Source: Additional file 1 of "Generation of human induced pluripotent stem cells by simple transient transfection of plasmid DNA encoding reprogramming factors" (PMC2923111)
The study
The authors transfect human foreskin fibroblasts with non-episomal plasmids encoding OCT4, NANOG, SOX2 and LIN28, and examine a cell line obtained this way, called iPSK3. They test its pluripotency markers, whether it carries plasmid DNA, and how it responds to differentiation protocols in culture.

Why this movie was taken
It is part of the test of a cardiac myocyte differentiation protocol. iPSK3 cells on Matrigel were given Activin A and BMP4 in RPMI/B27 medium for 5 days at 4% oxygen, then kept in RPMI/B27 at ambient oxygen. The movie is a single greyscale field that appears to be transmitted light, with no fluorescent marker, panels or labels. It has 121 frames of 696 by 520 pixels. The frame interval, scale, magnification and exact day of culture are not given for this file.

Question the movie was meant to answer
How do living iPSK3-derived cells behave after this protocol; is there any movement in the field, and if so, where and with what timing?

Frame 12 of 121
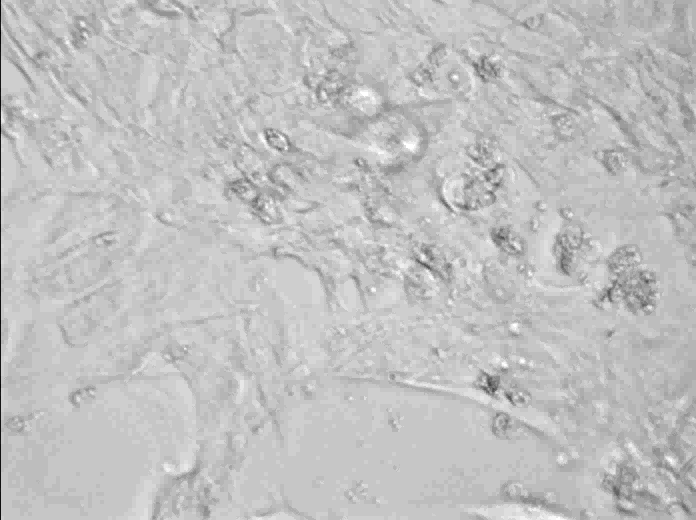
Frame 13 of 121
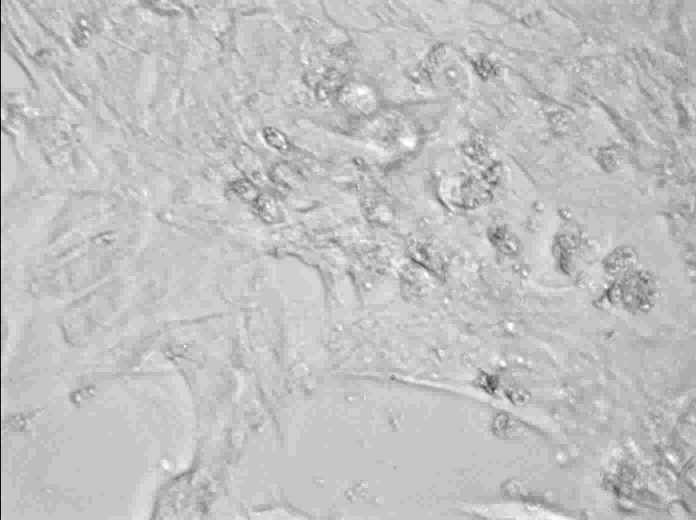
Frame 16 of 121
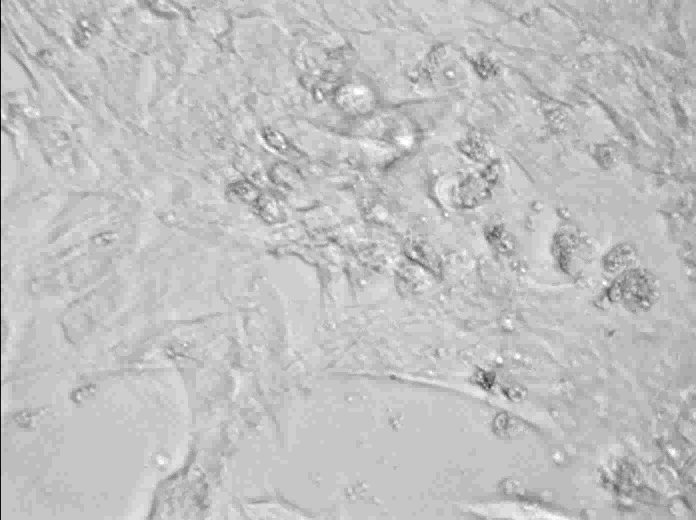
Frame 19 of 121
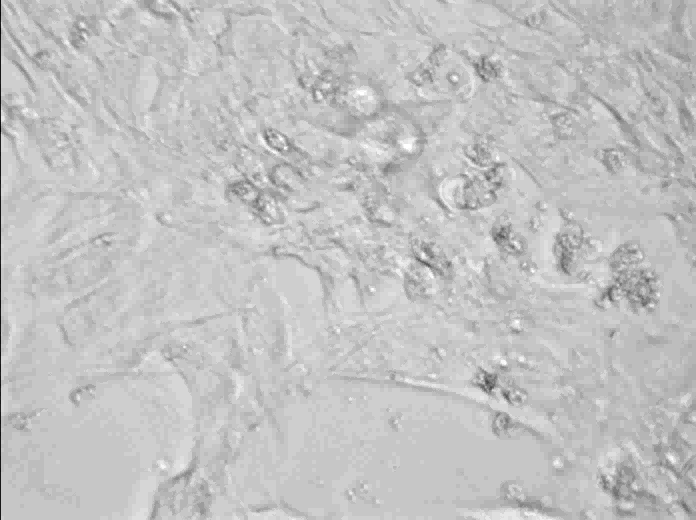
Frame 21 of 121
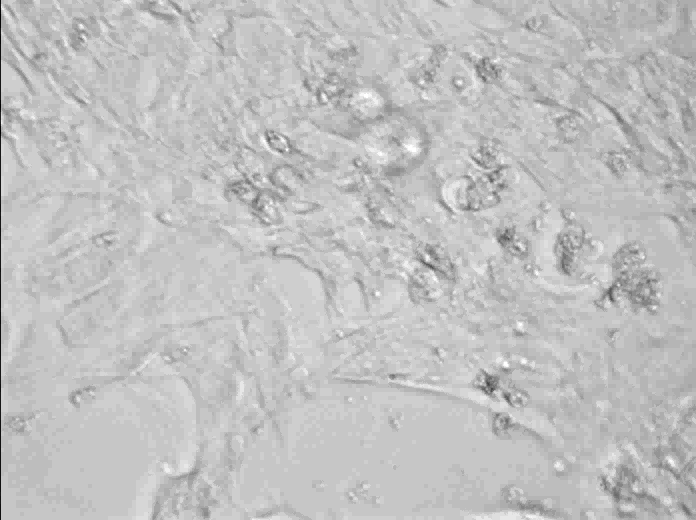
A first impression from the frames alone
The upper tissue is pulled up and left, not toward the one proposed shortening site. Seen: from frame 11 to 14-16, 64 to 68-69 and 110 to 117, the small round cell and bright bodies move up about as much as left. The dark-edged cells and the dark cluster below them move almost purely left. The cap of the ring-shaped cluster rises while its lower edge mainly goes left. The wrinkling tissue lies below and left of the bright bodies, so a single centre there should draw them down and left. Inference: a second active strip may lie in the dense elongated layer above and left, firing at the same time. Alternatively, contraction along one fibre axis widens the sheet across it, or tall bodies tilt and their images shift. The notes place the force at one site and do not explain this direction.

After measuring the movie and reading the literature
Beating heart-cell sheet probably has several pulling regions
In a sheet of heart cells grown from reprogrammed skin cells, the upper tissue moves up and left in all three beats, not toward the spot that visibly wrinkles, and its upper-left part starts a fraction of a frame earlier, so more than one region probably pulls, though where the second one lies is not settled.

The culture beats three times, and almost the whole sheet moves each time. The first reader noted that bright bodies in the upper field move up and left, although the wrinkling tissue lies below and to their left. This holds in 3 of 3 beats. The round cell moves about (-9,-10) px and the lower bright body (-7,-9), while the dark cells below go mostly left, (-13,-4) and (-13,-3). Only 16% of 121 vectors around the bodies point toward the wrinkling site, against 95% of 653 in the middle of the sheet. Debris on the bare patch stays still, so this is not drift. Two details are weaker: the ring cluster's cap and lower edge move alike, and the upper bright body goes more left than up in two beats.

Tilt of tall bodies is not the whole cause, because flat neighbours move the same way. Sideways bulging of the wrinkling patch is not either: it shortens on both axes, and tissue beneath it moves toward it.

Timing also argues against one site. The top-left tissue reaches half its excursion 0.6-0.8 frame before the wrinkling tissue, with 107 of 108 point measurements earlier across three beats; bottom-left is later by 0.4-0.5 frame. Tissue merely dragged by the wrinkling site should not lead it.

The evidence has clear limits. The upper-right tissue does not lead, local strain at top-left is barely ahead, and in absolute pixels the wrinkling tissue moves more in the first frame of two beats. One shared mode carries 95% of the motion. Two directional centres predict held-out blocks slightly better than one (0.644 against 0.590, better in 4 of 6 folds). They find the wrinkling tissue in 5 of 6 folds but put the second centre above the field in only 2 of 6, otherwise at the right. A single source beyond the top edge therefore remains possible.

My inference is a coupled sheet with more than one contracting region, about 75% likely. The reader's particular second site, upper left, is plausible but not established (about 45%), and 'firing at the same time' is only approximate. Force was not measured: no calcium, traction or sarcomere record exists for this field, so cause is untested.

The paper's passages use the movie only to show beating; Figure 5, from other fields, shows widespread troponin and calcium-active cells. Several contraction origins with timing offsets are already described in beating cardiomyocyte tissue (PMC6895104) and human iPS sheets (PMC7511828). This is one more field of a known kind, useful as a correction of a single-site reading.

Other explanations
1. Single source at the wrinkling tissue: about 5%. Against: wrong direction for y<180; top-left leads.
2. One dominant source off the top edge, the wrinkling patch being a soft spot that is squeezed passively: about 20%. For: 5 of 6 single-centre refits lie above the top edge, mostly near (250,-110), and reach 0.590. Against: 5 of 6 two-centre refits put a centre on the wrinkling tissue, which shortens strongly on both axes.
3. Sideways widening of contraction along one axis AT THE WRINKLING SITE: below 5%. Against: it shortens on both axes and the tissue below moves toward it. Widening may occur locally at the top-left.
4. Tilt of tall bodies: rejected as whole cause, probably a contributor. Flat surround (-4.9,-3.9), bodies (-6.9,-6.8), flat sheet above/right (-4.9,-6.7). No focal stack exists to measure it.
5. Drift: rejected. Coarse codec blocks limit fine strain and could blur timing; the same order in three beats makes them an unlikely cause of the lead.

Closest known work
PMC6895104 (opened by passages), the nearest: digital image correlation of spontaneously beating cardiomyocyte tissue maps a primary and secondary/tertiary contraction origins and the timing between them, and notes that centres of beating frequency and magnitude need not coincide. Same: several origins with offsets in one label-free field. Left as new: only this field and cell line.
PMC7511828 (opened by passages): human iPS cardiomyocyte sheets; contraction starts at multiple sites, and the centre may be passively stretched. Differs: monolayer with field potentials.
PMC5805275 (opened by passages): contraction is spread heterogeneously across human stem-cell cardiomyocyte monolayers; no vectors.
PMC3984432 (search abstract only): image correlation on single iPS cardiomyocytes.

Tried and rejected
A horizontal dy jump near y=190 at the right looked like a seam; row differences showed only the regular 4-px codec grid, and I infer window locking across a low-texture gap. Divergence minima at padded edges and at (496,116) were not used. The first debris track failed from repeat matches and was redone. The fitted focus of the right half of the upper field sits on the search limit, so it gives no location. Three centres gain almost nothing (0.654 against 0.644), with unstable extra centres. Frame 120 is overexposed (mean 215 against about 191) and was kept out of all peak averages.

